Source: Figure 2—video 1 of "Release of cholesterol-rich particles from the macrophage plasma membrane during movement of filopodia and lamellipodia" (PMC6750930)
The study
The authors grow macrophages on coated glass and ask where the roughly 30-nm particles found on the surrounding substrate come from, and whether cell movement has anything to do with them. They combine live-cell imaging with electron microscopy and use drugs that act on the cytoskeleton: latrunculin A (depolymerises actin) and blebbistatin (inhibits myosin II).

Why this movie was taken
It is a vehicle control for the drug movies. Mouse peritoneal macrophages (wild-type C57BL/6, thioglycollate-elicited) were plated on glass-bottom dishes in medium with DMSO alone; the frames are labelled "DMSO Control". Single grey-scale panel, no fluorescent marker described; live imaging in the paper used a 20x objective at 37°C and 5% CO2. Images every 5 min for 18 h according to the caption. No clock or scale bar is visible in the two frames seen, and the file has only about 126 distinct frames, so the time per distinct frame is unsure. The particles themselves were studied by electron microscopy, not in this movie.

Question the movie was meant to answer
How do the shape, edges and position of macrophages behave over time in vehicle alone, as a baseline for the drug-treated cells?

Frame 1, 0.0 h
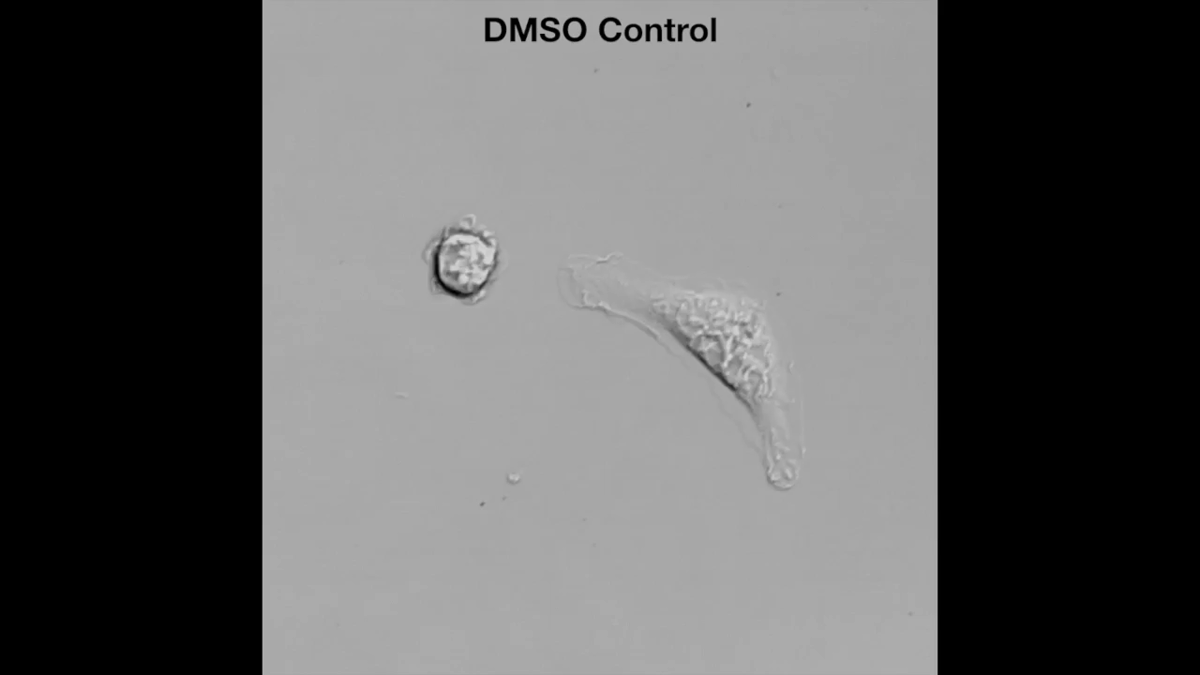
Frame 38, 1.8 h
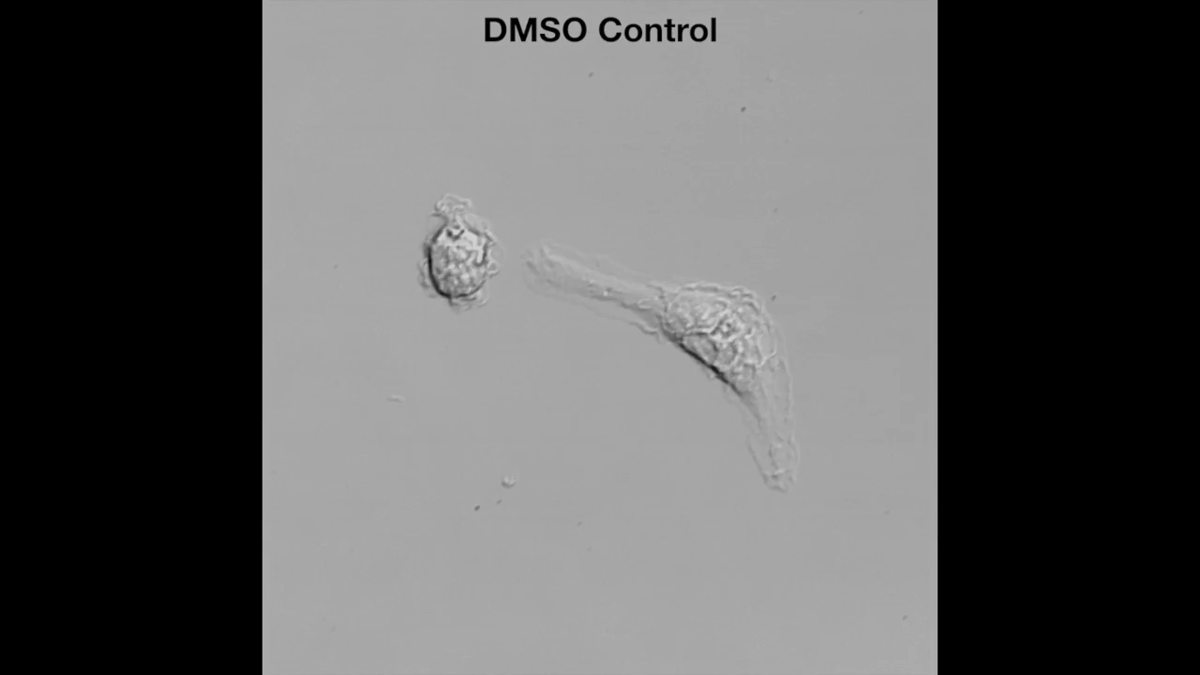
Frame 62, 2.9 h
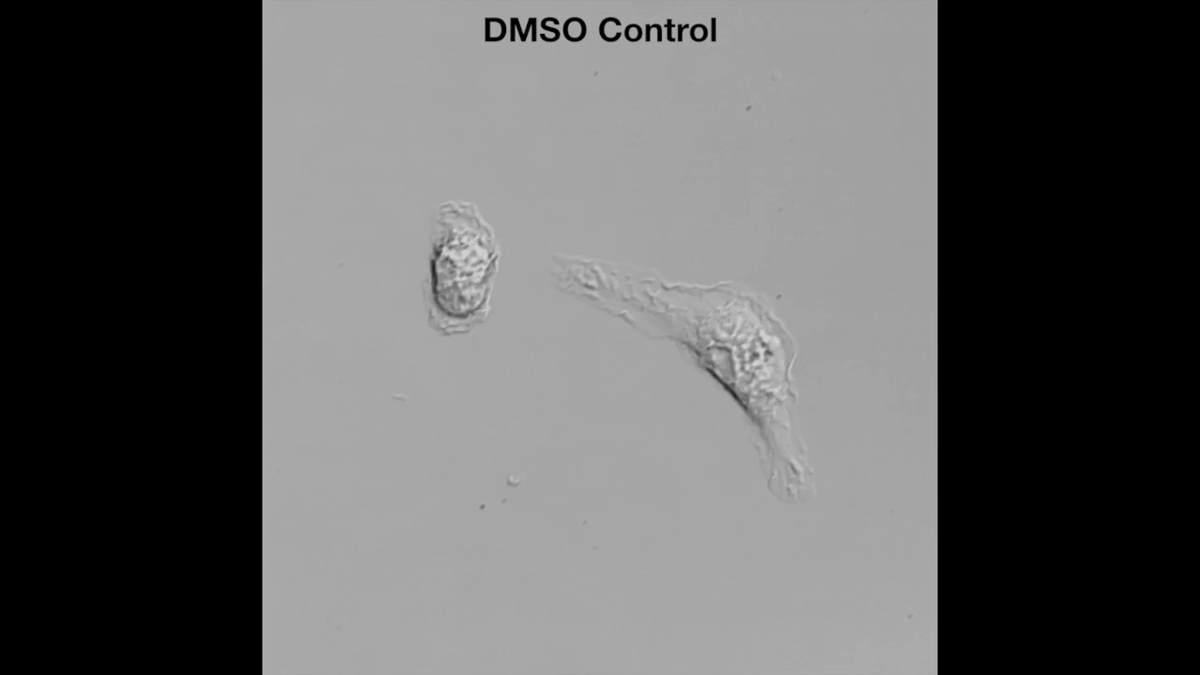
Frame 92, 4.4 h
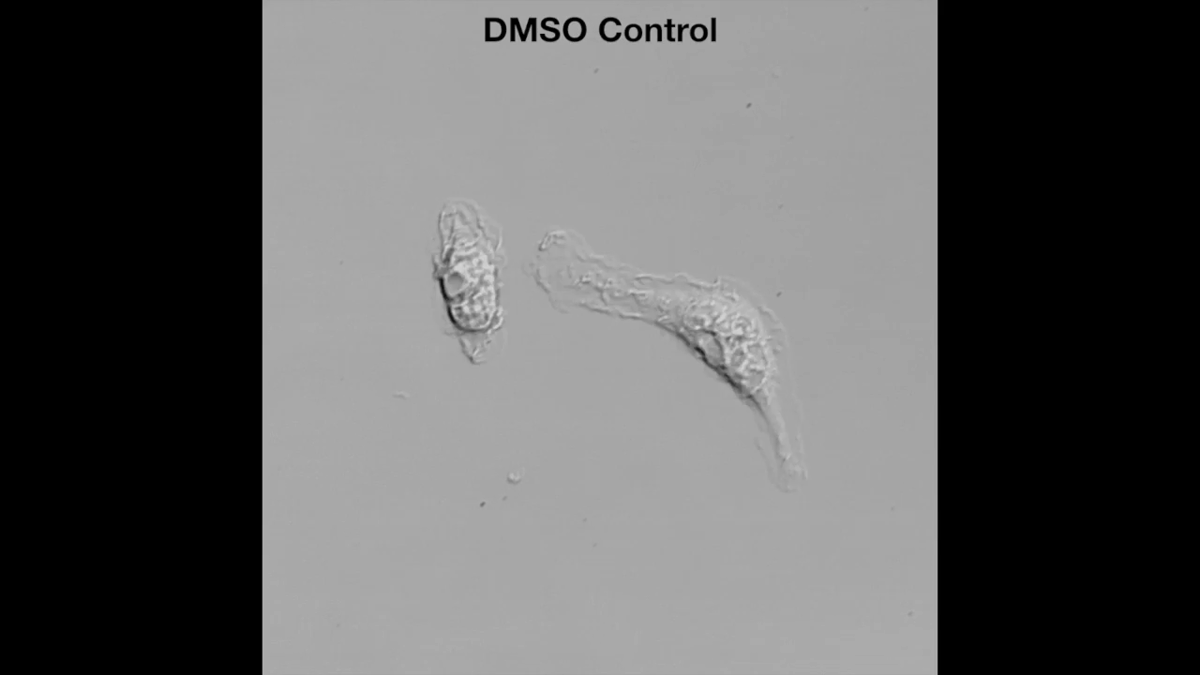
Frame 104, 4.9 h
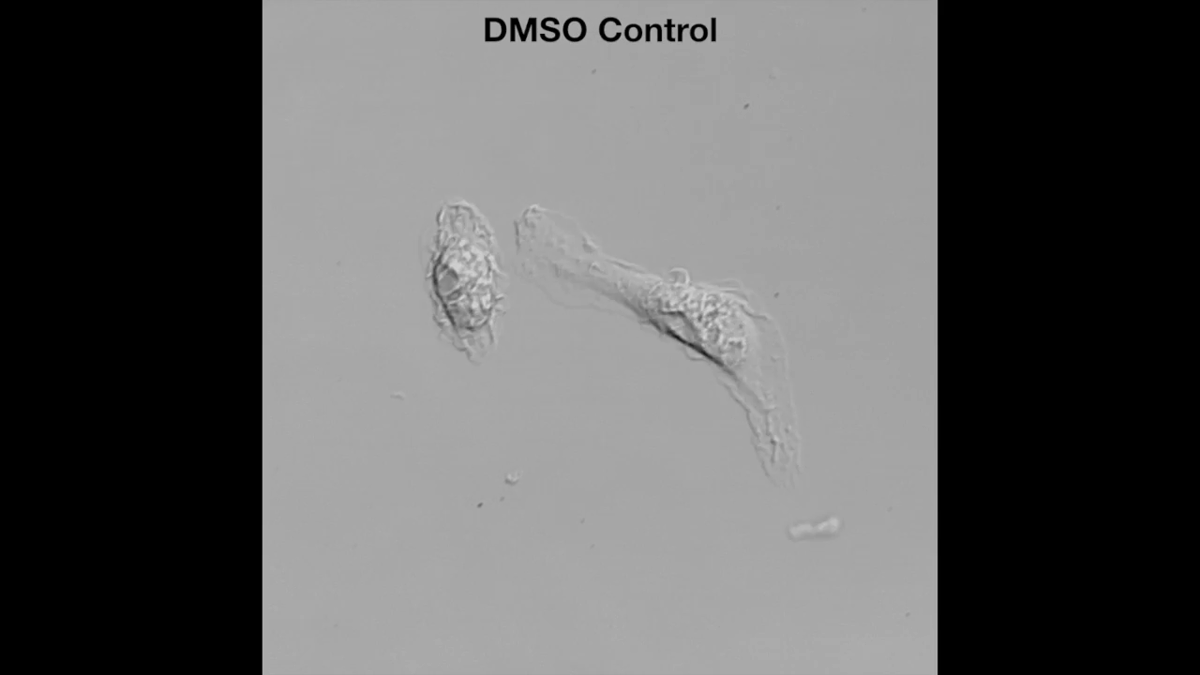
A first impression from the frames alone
Cell stays bent for about 11 h although its two ends appear to pull against each other, then straightens as persistent migration begins. Seen: until about 11.4 h the body sits at the outer corner of a bend, with a steep concave edge and a faint sheet along the convex side. By 12.8 h the cell is nearly straight, and its later net movement is in one overall direction. Inference: a cell under tension between only two anchors should straighten, so a persistent bend suggests a third anchorage under the body or convex sheet. Losing that hold, and not only the rear tip, may have ended the oscillation. The notes describe a two-ended tug-of-war and do not consider this third site. Straightening could instead simply follow from the rear retracting.

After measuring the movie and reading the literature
Bent macrophage keeps its corner, withdraws one leg
One macrophage stayed bent for about 11 hours and straightened as one of its two legs withdrew, while the thin sheet at its outer corner stayed nearly in place and ended up at the tail.

First, what could not be tested: these movies carry no adhesion marker or force map, and the straightening happened once, in one cell. Where the cell holds on, and why it let go, are therefore inferences.

The larger macrophage is bent for about eleven hours. After registration on fixed debris, the angle between its processes averaged 146° for ten hours and rose to about 177° between 11.5 and 12.5 h. In the first ten hours the body travelled 228 px for a net 21 px; from 13.6 to 17 h it made 84 px net from a 90 px path. The first reader's description holds, although the bend is modest and was already opening slowly, from 142° to 152°.

The suggested mechanism has two parts. The first, that something besides the two tips holds the cell, is plausible. A thin ruffling sheet lines the outer side from the first frame. One cell in five other movies, in Figure 7-video 1, also stays bent, and its electron micrograph shows a triangular corner on the outer side.

The second part, that losing this hold ended the standoff, is not supported. From 9 to 13.5 h the outer margin stayed at 52-54 px on the corner ray and 64-67 px on the north ray, while the same measurement detects its later withdrawal. What moved was the far leg: its end narrowed at 10.4 h and its tip withdrew about 150 px by 12.5 h, the body following. The tail then lay at the lower end of the old sheet.

Some results count against this reading. The corner had crept inward by 9 px before 10 h. A third ray, due east, dipped from 52 to 42 px and recovered, with scatter as large as the dip. The tail re-extended after 13.4 h, so it is partly new. The front re-opened from a stalk to a flat lamella at about the time the rear narrowed, so whether front or rear acted first is open.

The blebbistatin-treated cell was round; it never had two arms and does not test the idea.

The source text seen uses this movie only to show that lamellipodia move in vehicle. Concave contractile edges between adhesion sites are established (PMC8391736), and rear retraction starting movement is known in Dictyostelium (PMC5863766). What remains is a small, single-cell detail: a side sheet that keeps its place and comes to lie at the tail. Laser release of leg versus corner, with traction maps, would settle it.

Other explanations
1. Release of a third (convex) anchor started it (first reader). For: the corner crept in slowly over 0-10 h, the east ray dips at 11.2-12 h, and adhesions under the body cannot be seen. Against: corner and north rays steady from 9 to 13.5 h while the cell straightened. About 12%.
2. Bend held by stiffness with no anchor at the corner. Against: the body slid tens of px along the bend with the angle staying at 146-154°, and the margin stayed when the body left. For: no adhesion data. About 10%.
3. The front pulled the rear loose. For: the front, a thin stalk at about 9.5-10 h, had re-opened as a flat lamella by 10.4 h (frames 200 and 218), the same time as the rear narrowing, and it passed the small cell at about 11.5-13.3 h. Order of front and rear is not resolved. About 45% as a contributor; compatible with the best explanation.
4. Floating round cell at frames 257-258 set it off: withdrawal had already been under way for about an hour. Under 2%.
5. Drift or splice: excluded.

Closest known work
Nearest opened: PMC8391736 (passages read). U2OS cells on cross patterns and in gels: inward-curved contractile edges span adhesion sites, radius = line tension / surface tension. Same: concave edge between anchored regions. Differs: imposed patterns, not macrophages, no leg withdrawal.
PMC5863766 (passages read): Dictyostelium; rear retraction starts migration from a repellent, front protrusion toward an attractant. Same: movement can begin with the rear. Differs: chemical cue, seconds not hours, no bend.
PMC10482382 (abstract opening only): adhesion and crawling at convex edges, actin cables at concave edges.
PMC10881163 (abstract opening only): fibroblasts retract a narrow trailing edge irregularly and abruptly.
Left as new: only the one-cell detail that an existing side sheet keeps its place and comes to lie at the tail.

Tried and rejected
East edge ray: too noisy to decide, reported above. Angles after 17 h rejected because the cell leaves the measuring column. In Figure 7-video 1 I looked by eye for a link between the convex ruffle and the bend: the angle was 147-165° (mean 159 ± 5°) throughout, ruffles came and went, and a bright particle disturbs the body position, so this neither supports nor refutes a third anchor. Two searches, on one-dimensional stick-slip migration and on concave-arc models, mostly returned unrelated papers; the second gave PMC8391736.

